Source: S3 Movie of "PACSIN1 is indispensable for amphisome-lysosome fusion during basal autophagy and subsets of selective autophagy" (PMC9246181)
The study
The authors study PACSIN1, a membrane-binding F-BAR protein, and its possible part in autophagy, mostly in cultured human cells. They then turn to the nematode Caenorhabditis elegans and its PACSIN homolog, sdpn-1, using worms that express human α-synuclein fused to YFP in body muscle (an aggregation-prone protein linked to Parkinson disease).

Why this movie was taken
It belongs to a bending (thrashing) assay, in which worms in M9 buffer are recorded for 30 s and their body thrashes counted. This animal is the control: it expresses α-synuclein::YFP and is wild type for sdpn-1. It is at the day 5 adult stage; other movies cover day 1 and sdpn-1 mutants. Worms were grown at 20°C. Single panel, one worm, low-magnification view that looks like transmitted light; no fluorescence is evident, so the YFP is not read out here. Scale bar 1 mm. No clock is printed; the file has 240 frames, about 169 distinct (some repeat), and the frame interval is not stated.

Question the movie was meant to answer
How does a day 5 adult of this control strain move in liquid, and how often does its body bend?

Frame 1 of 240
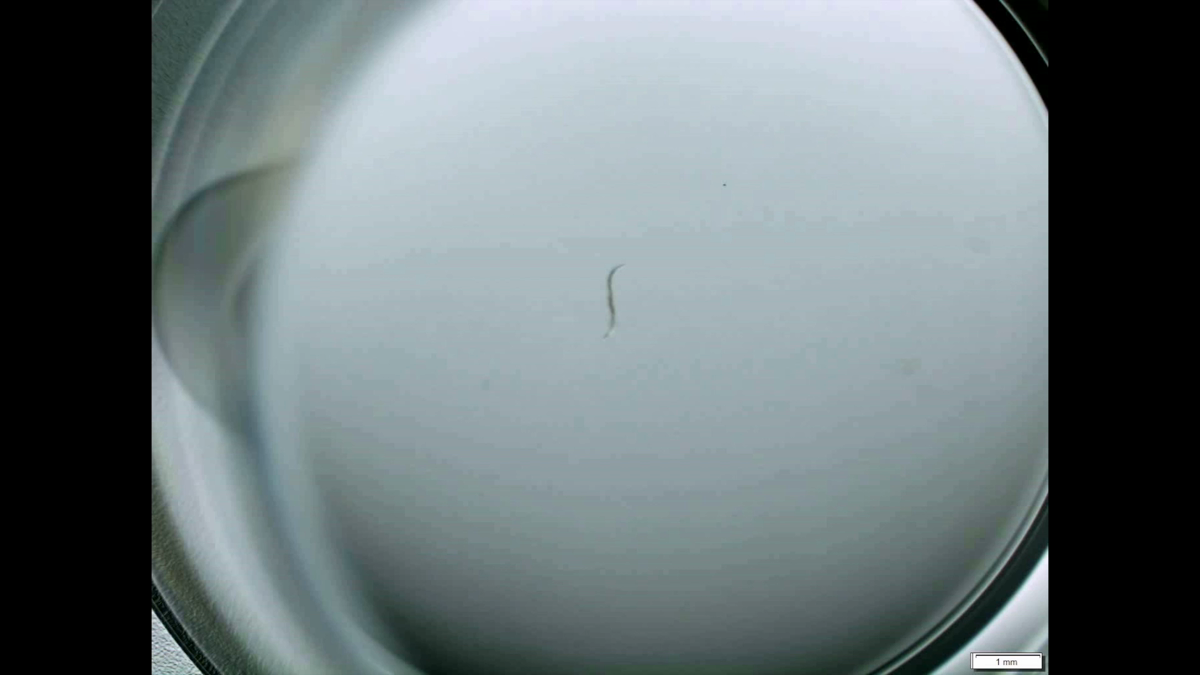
The system is the worm's locomotor circuit and the muscle it drives. In C. elegans, cholinergic motor neurons excite body-wall muscle on one side of the body while GABAergic neurons relax the opposite side. The muscle pulls on the cuticle against internal pressure, and stretch feedback helps pass each bend along the body. In liquid, low resistance normally turns the slow crawling wave into rapid, C-shaped thrashes, usually one to two cycles per second in healthy young adults.

Here the muscle also carries α-synuclein::YFP, which in worms of this type forms more inclusions with age, while muscle itself declines. Thrash rate therefore reports the combined output of neurons, muscle and energy supply, not aggregation directly. With sdpn-1 intact, this day 5 animal sets the baseline against which loss of the PACSIN homolog can be judged.

At this instant the worm, about 1.1 mm long and so adult-sized, holds a shallow S: its two ends curve in opposite directions and its midbody is nearly straight. Muscle is thus probably shortened on opposite sides near the two ends, perhaps caught between full bends. The darker midbody is probably intestine and gonad. Head and tail cannot be told apart, and one posture cannot give a rate.

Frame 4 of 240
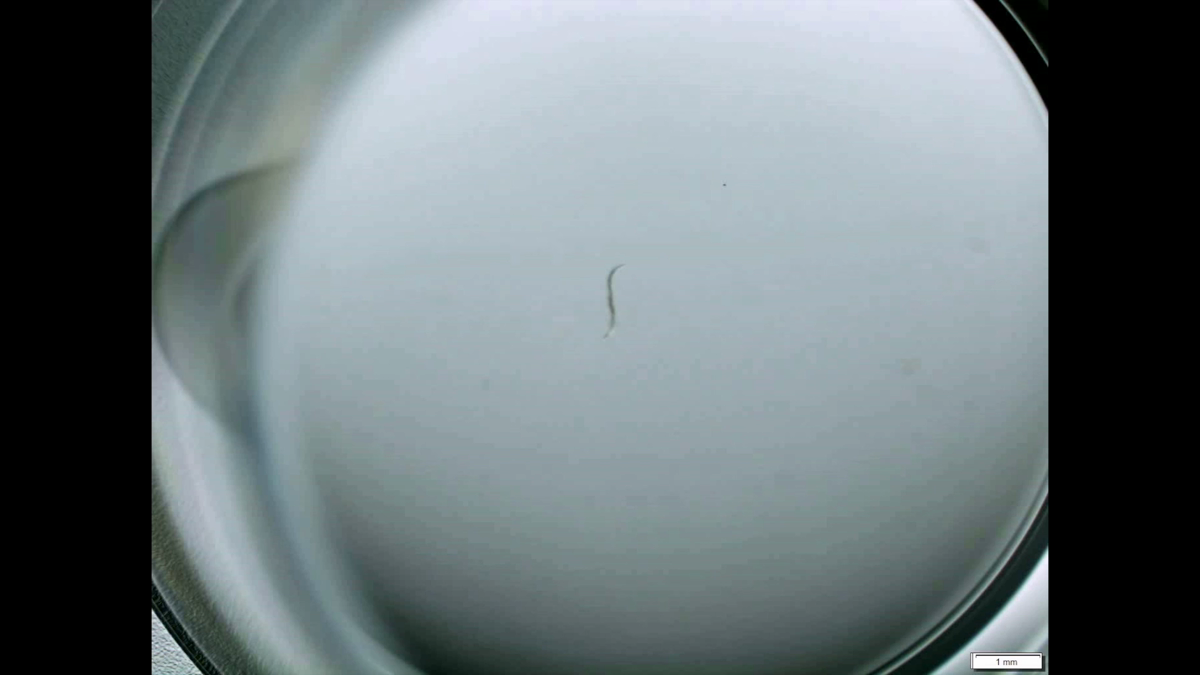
The worm shows no visible bend over these frames: both ends keep their opposite curves, the midbody stays nearly straight, and the body neither drifts nor turns. If the 240 frames span the 30 s assay, this interval is about 0.4 s, long enough for a healthy young adult to make a good part of a thrash cycle. A true hold would therefore mean a brief pause, with muscle tone on each side steady rather than alternating, and would weaken my earlier suggestion that the worm was caught mid-stroke.

However, some frames in this file are repeats, and an unchanged picture may be one image shown several times. So I would not yet read this as fatigue, α-synuclein toxicity or age-related muscle weakness. The held S shape also cannot tell active contraction from a relaxed body resting in that posture.

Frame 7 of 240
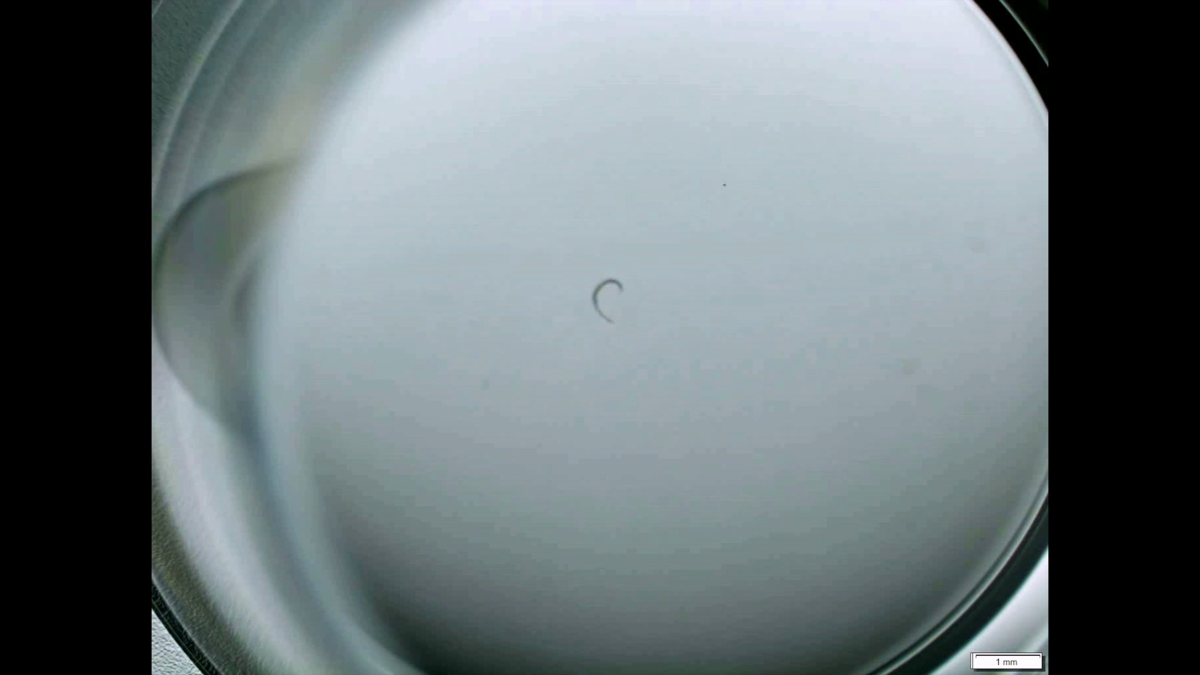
The worm makes a strong C-shaped bend, so its motor circuit is now shortening muscle along one side of most of the body. The end already curved toward that side tightens into a hook, the midbody joins the same curve, and the far end gives up its opposite bend but stays much straighter. This order fits a wave that starts at the hooked end, which is probably the head, since swimming worms usually bend from the head; the finer taper of the other end also suggests a tail.

Most of the change comes in the first frame step (about 0.1 s if the file spans 30 s), then the curve deepens more slowly, as expected near the peak of a stroke, when elastic resistance of the body grows and drive is about to switch sides. This supports my first reading of the S as a posture between bends; the later stillness was a short pause or repeated frames. At day 5, with α-synuclein in its muscle, this worm can still bend deeply and quickly, but a rate needs the return strokes.

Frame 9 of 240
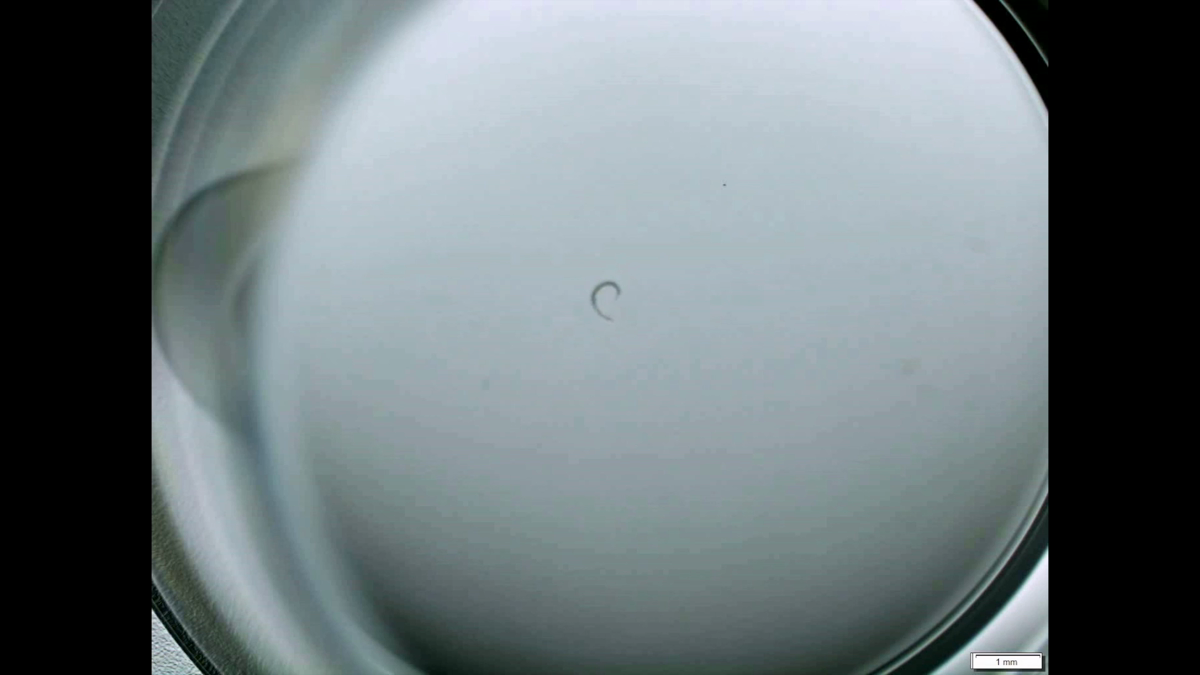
The motor circuit is still shortening muscle on the same side, and the bend now includes more of the rear half. The hooked, probable head end curls further inward, while the far end, nearly straight before, starts to curve the same way, bringing the two ends closer together. This fits a wave travelling from head to tail, with each segment's bend helping to recruit the next, probably through stretch feedback. Water drag and elastic recoil of the body could also shape the trailing tail, so its curve need not be wholly active.

Because the C keeps deepening, my suggestion that drive was about to switch sides at frame 7 was premature: no return stroke has begun. If the file spans 30 s, this same-sided bend has now lasted roughly 0.3–0.6 s, which would be slow for a vigorous young adult's half-cycle. The uncertain timing and repeated frames make that only a hint, not evidence of α-synuclein toxicity or ageing muscle.

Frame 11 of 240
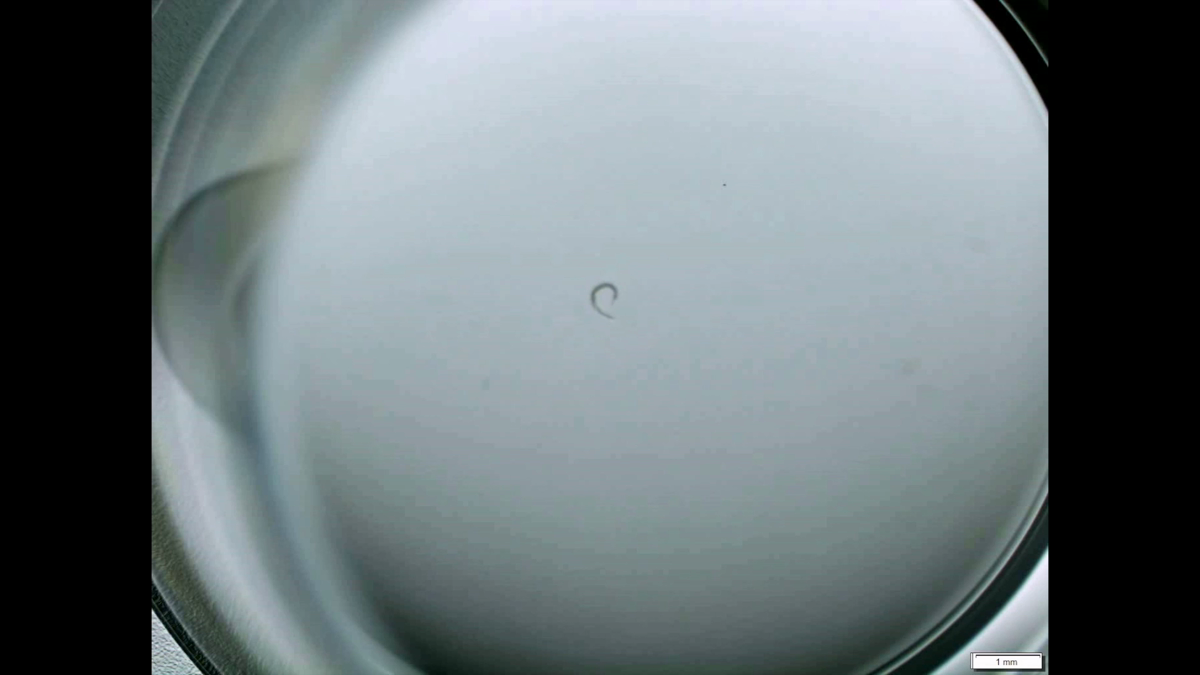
The worm is still tightening the same C, so muscle on the inner side is staying short while the outer side is held stretched. The probable head end has swung further toward the tail, narrowing the gap between the two ends, and the body now forms an almost closed loop with no sign of a return stroke. Curvature is strongest across the front half and into the midbody, while the last part of the tail stays fairly straight, so the bend has probably not fully reached the tail, or the thin tail is mainly being carried along.

The change is small and gradual compared with the fast start of the stroke. That would fit muscle force approaching balance with the stiffness of cuticle and pressurised body, with GABA release probably keeping the outer side relaxed. A bend this deep argues against severe muscle weakness, but the switch to the opposite side is late. One prolonged bend could equally be a turn-like coil, so it says little about thrash rate.

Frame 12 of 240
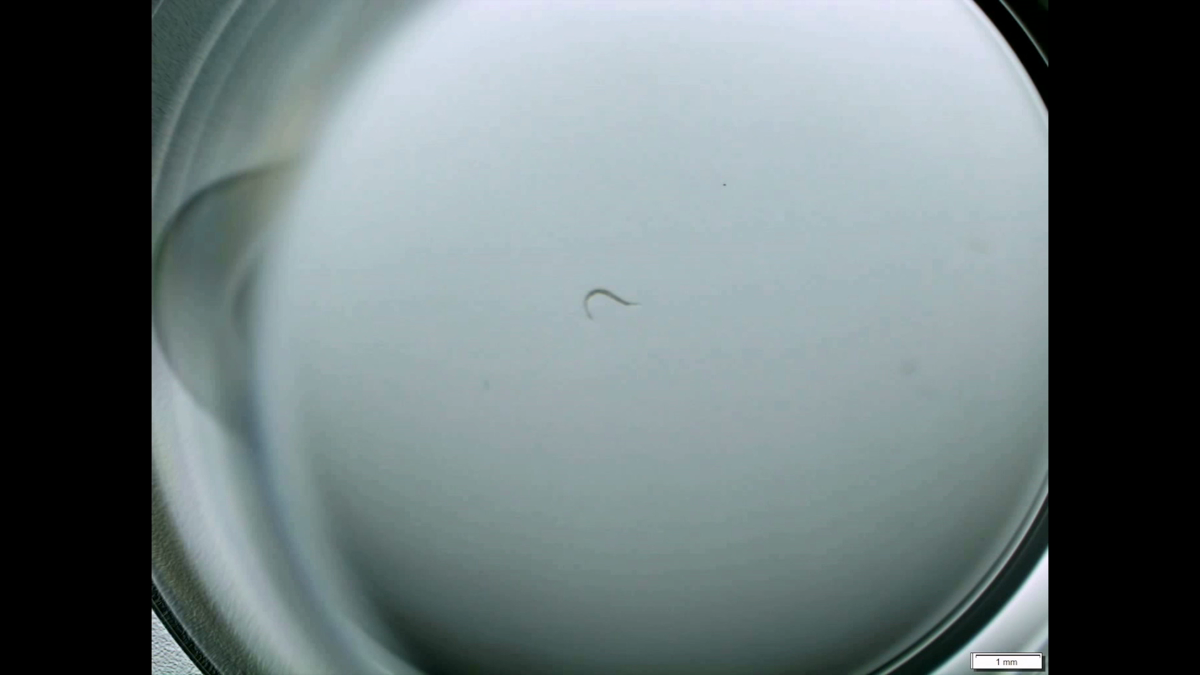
The worm has begun its return stroke. The hooked end swings open and its tip now curves slightly the opposite way, while the other end stays bent in the old direction. The strongest bend therefore sits nearer that other end, as expected if the old bend is travelling away from the hooked end while a new, opposite one starts behind it. Motor neurons have probably switched drive there: the shortened muscle is released by GABA while cholinergic drive excites the other side. Elastic recoil of cuticle and stretched muscle would help the opening.

The release appears within one frame step, but the whole image changes with it, so some recorded moments are probably missing here and its speed cannot be judged. It does show that the body is not stuck in its coil. Both tips taper, but the other end is paler and thins over a longer length, as a hermaphrodite tail does. That agrees with the wave direction in making the opened end the probable head.

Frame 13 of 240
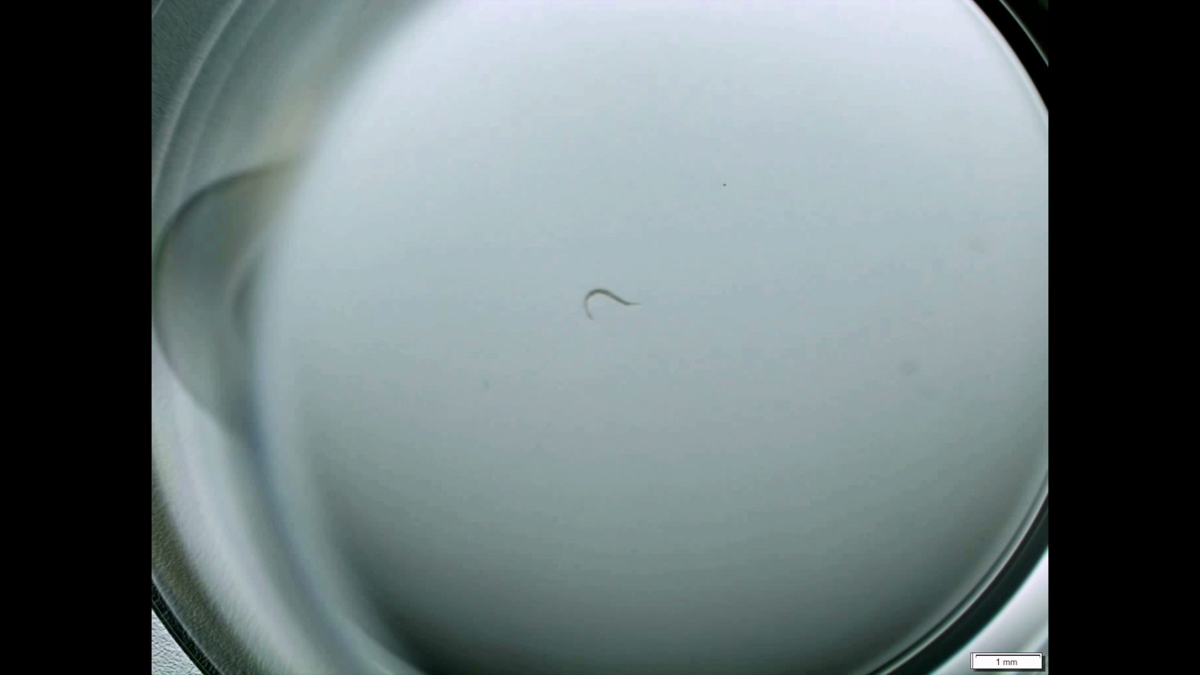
The worm shows no change in posture: the opened end keeps its slight reverse curve, the old bend stays in the other half, and the body has not drifted. This is most likely a repeated image rather than a pause in motor drive, because the body was in the middle of a fast return stroke one frame earlier. At this size water drag outweighs inertia, so a worm could stop almost at once if its muscle forces balanced, but such an abrupt halt is less likely.

The repeats also affect my reading of the release at frame 12. With about 169 distinct images over a possible 30 s, real samples would average nearly 0.2 s apart, so the opening may have been slower than I suggested. Nothing here bears on muscle weakness, and whether the new bend travels along the body, completing the stroke, is still to be seen.

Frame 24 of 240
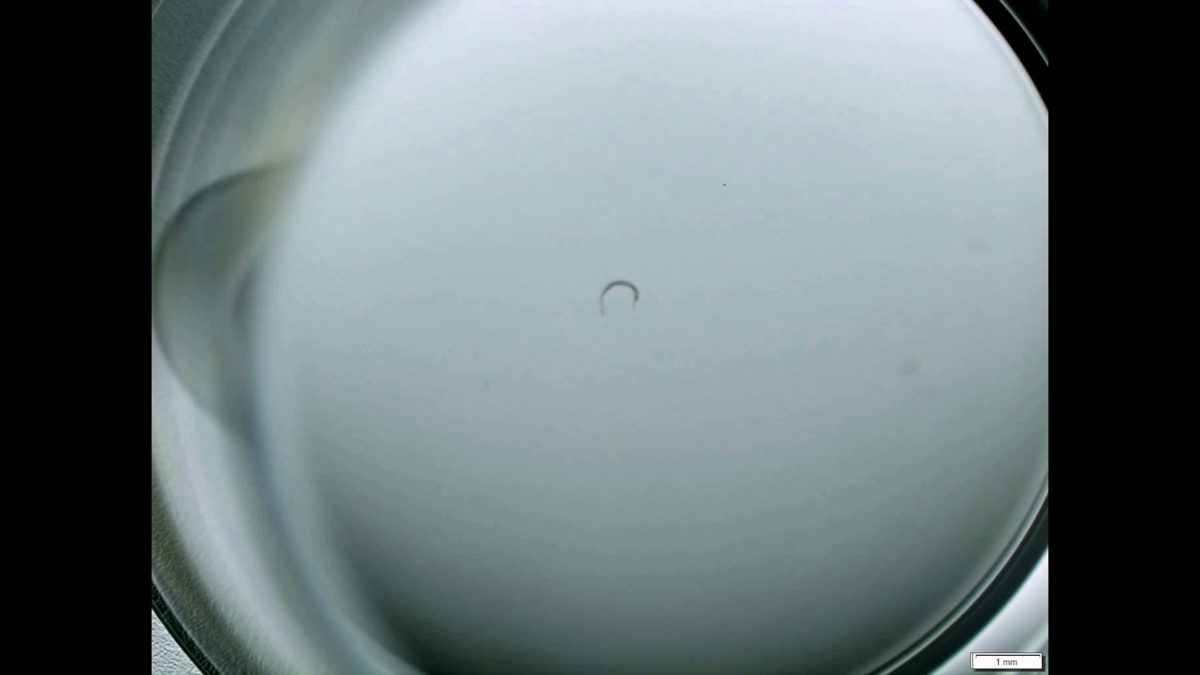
The worm completes its return stroke, makes a full bend to the opposite side, then switches back, so its motor circuit is alternating drive between the two sets of body-wall muscle. The body first nearly straightens while the tail tip keeps the old bend, then the leading half curls into an opposite C. Before that C fades, its leading tip turns back while the bend sits further along the body, and the animal then closes into a C on the original side.

The same end has now led both reversals, which strengthens its identity as the head and fits a head-to-tail wave relayed by stretch feedback. The deep bend's return within this rhythm weakens my idea of a turn-like coil.

From C to same-sided C takes roughly 13–17 frames, about 1.6–2.1 s if the file spans 30 s. That would be slower than typical young adults, possibly through age or α-synuclein load, but one cycle cannot separate these causes or set the rate.

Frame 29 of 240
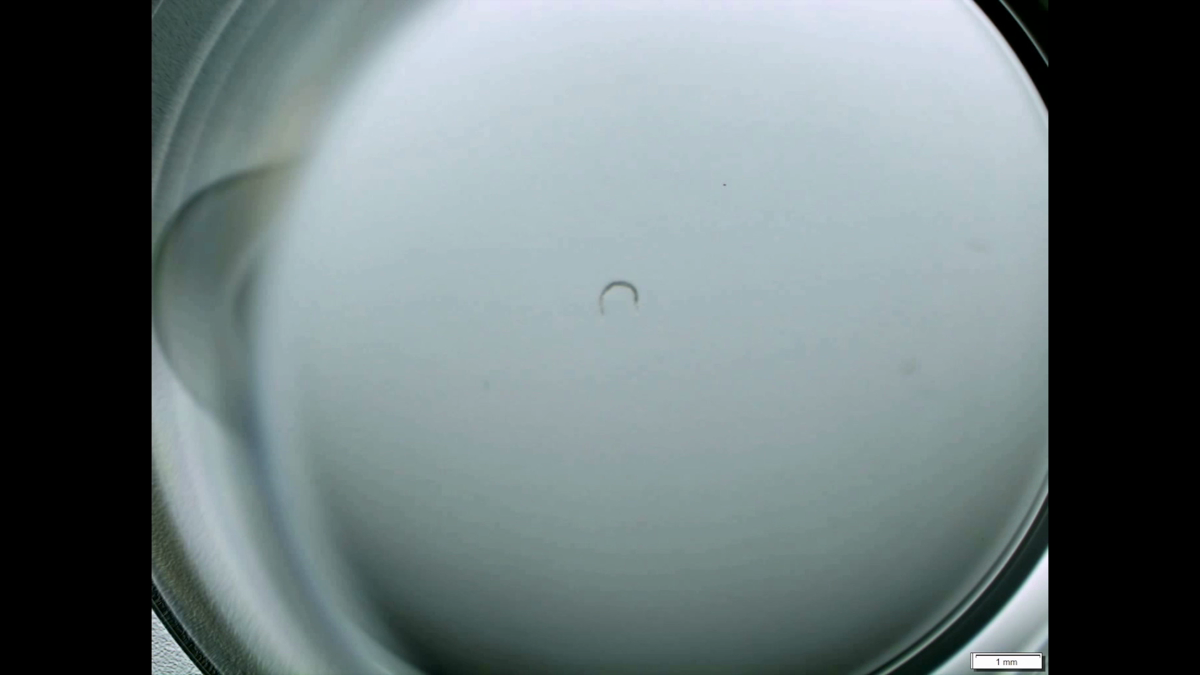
The worm shows nothing new until the last of these frames: frames 25–28 repeat the C of frame 24, so they cannot reveal whether the motor circuit paused or kept switching. An exact repeat, with neither body nor tip moving at all, is not what a swimming worm produces, and the whole image had jumped just before it. I would therefore not read the held C as sustained cholinergic drive or as a stalled rhythm.

At frame 29 movement resumes at one end only. The tip that has led the earlier reversals is slightly less tucked in, while the midbody and the other end keep their bend. This is probably the first sign of the return stroke, with drive changing sides at the head before the old bend has left the rest of the body.

Nothing here bears on α-synuclein or ageing muscle. The true length of the C is unknown, though the missing moments before it probably make up for some of the repeated time.

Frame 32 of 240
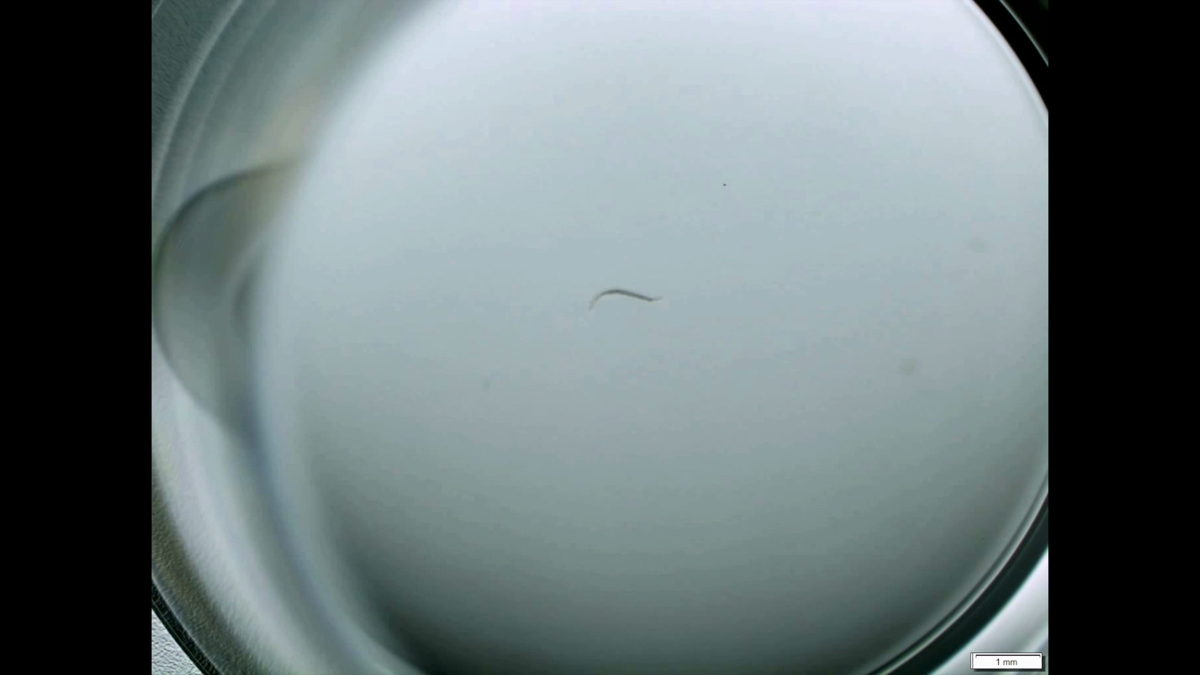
The worm opens its C and begins a return stroke, so the motor circuit has switched drive to the opposite muscle, starting at one end. That end opens first, with its tip angled outward; by the next frame the midbody has nearly straightened and the tip curves the opposite way, while the other end keeps the old bend. Elastic recoil could help straighten the body, but it would not carry the tip past straight, and water drag would make the tip trail. The reversed tip therefore points to active contraction, probably cholinergic drive there with GABA relaxing the formerly short side.

The leading end is the one that led earlier reversals, so this again fits a wave from the head. Opening takes two frame steps, about 0.25 s if the file spans 30 s, and here successive images are real samples. The muscle can thus relax and be pulled straight quickly, which is better evidence than the jump at frame 12. The last frame repeats the one before it, so the stroke has not really paused; the opposite C has not yet formed.

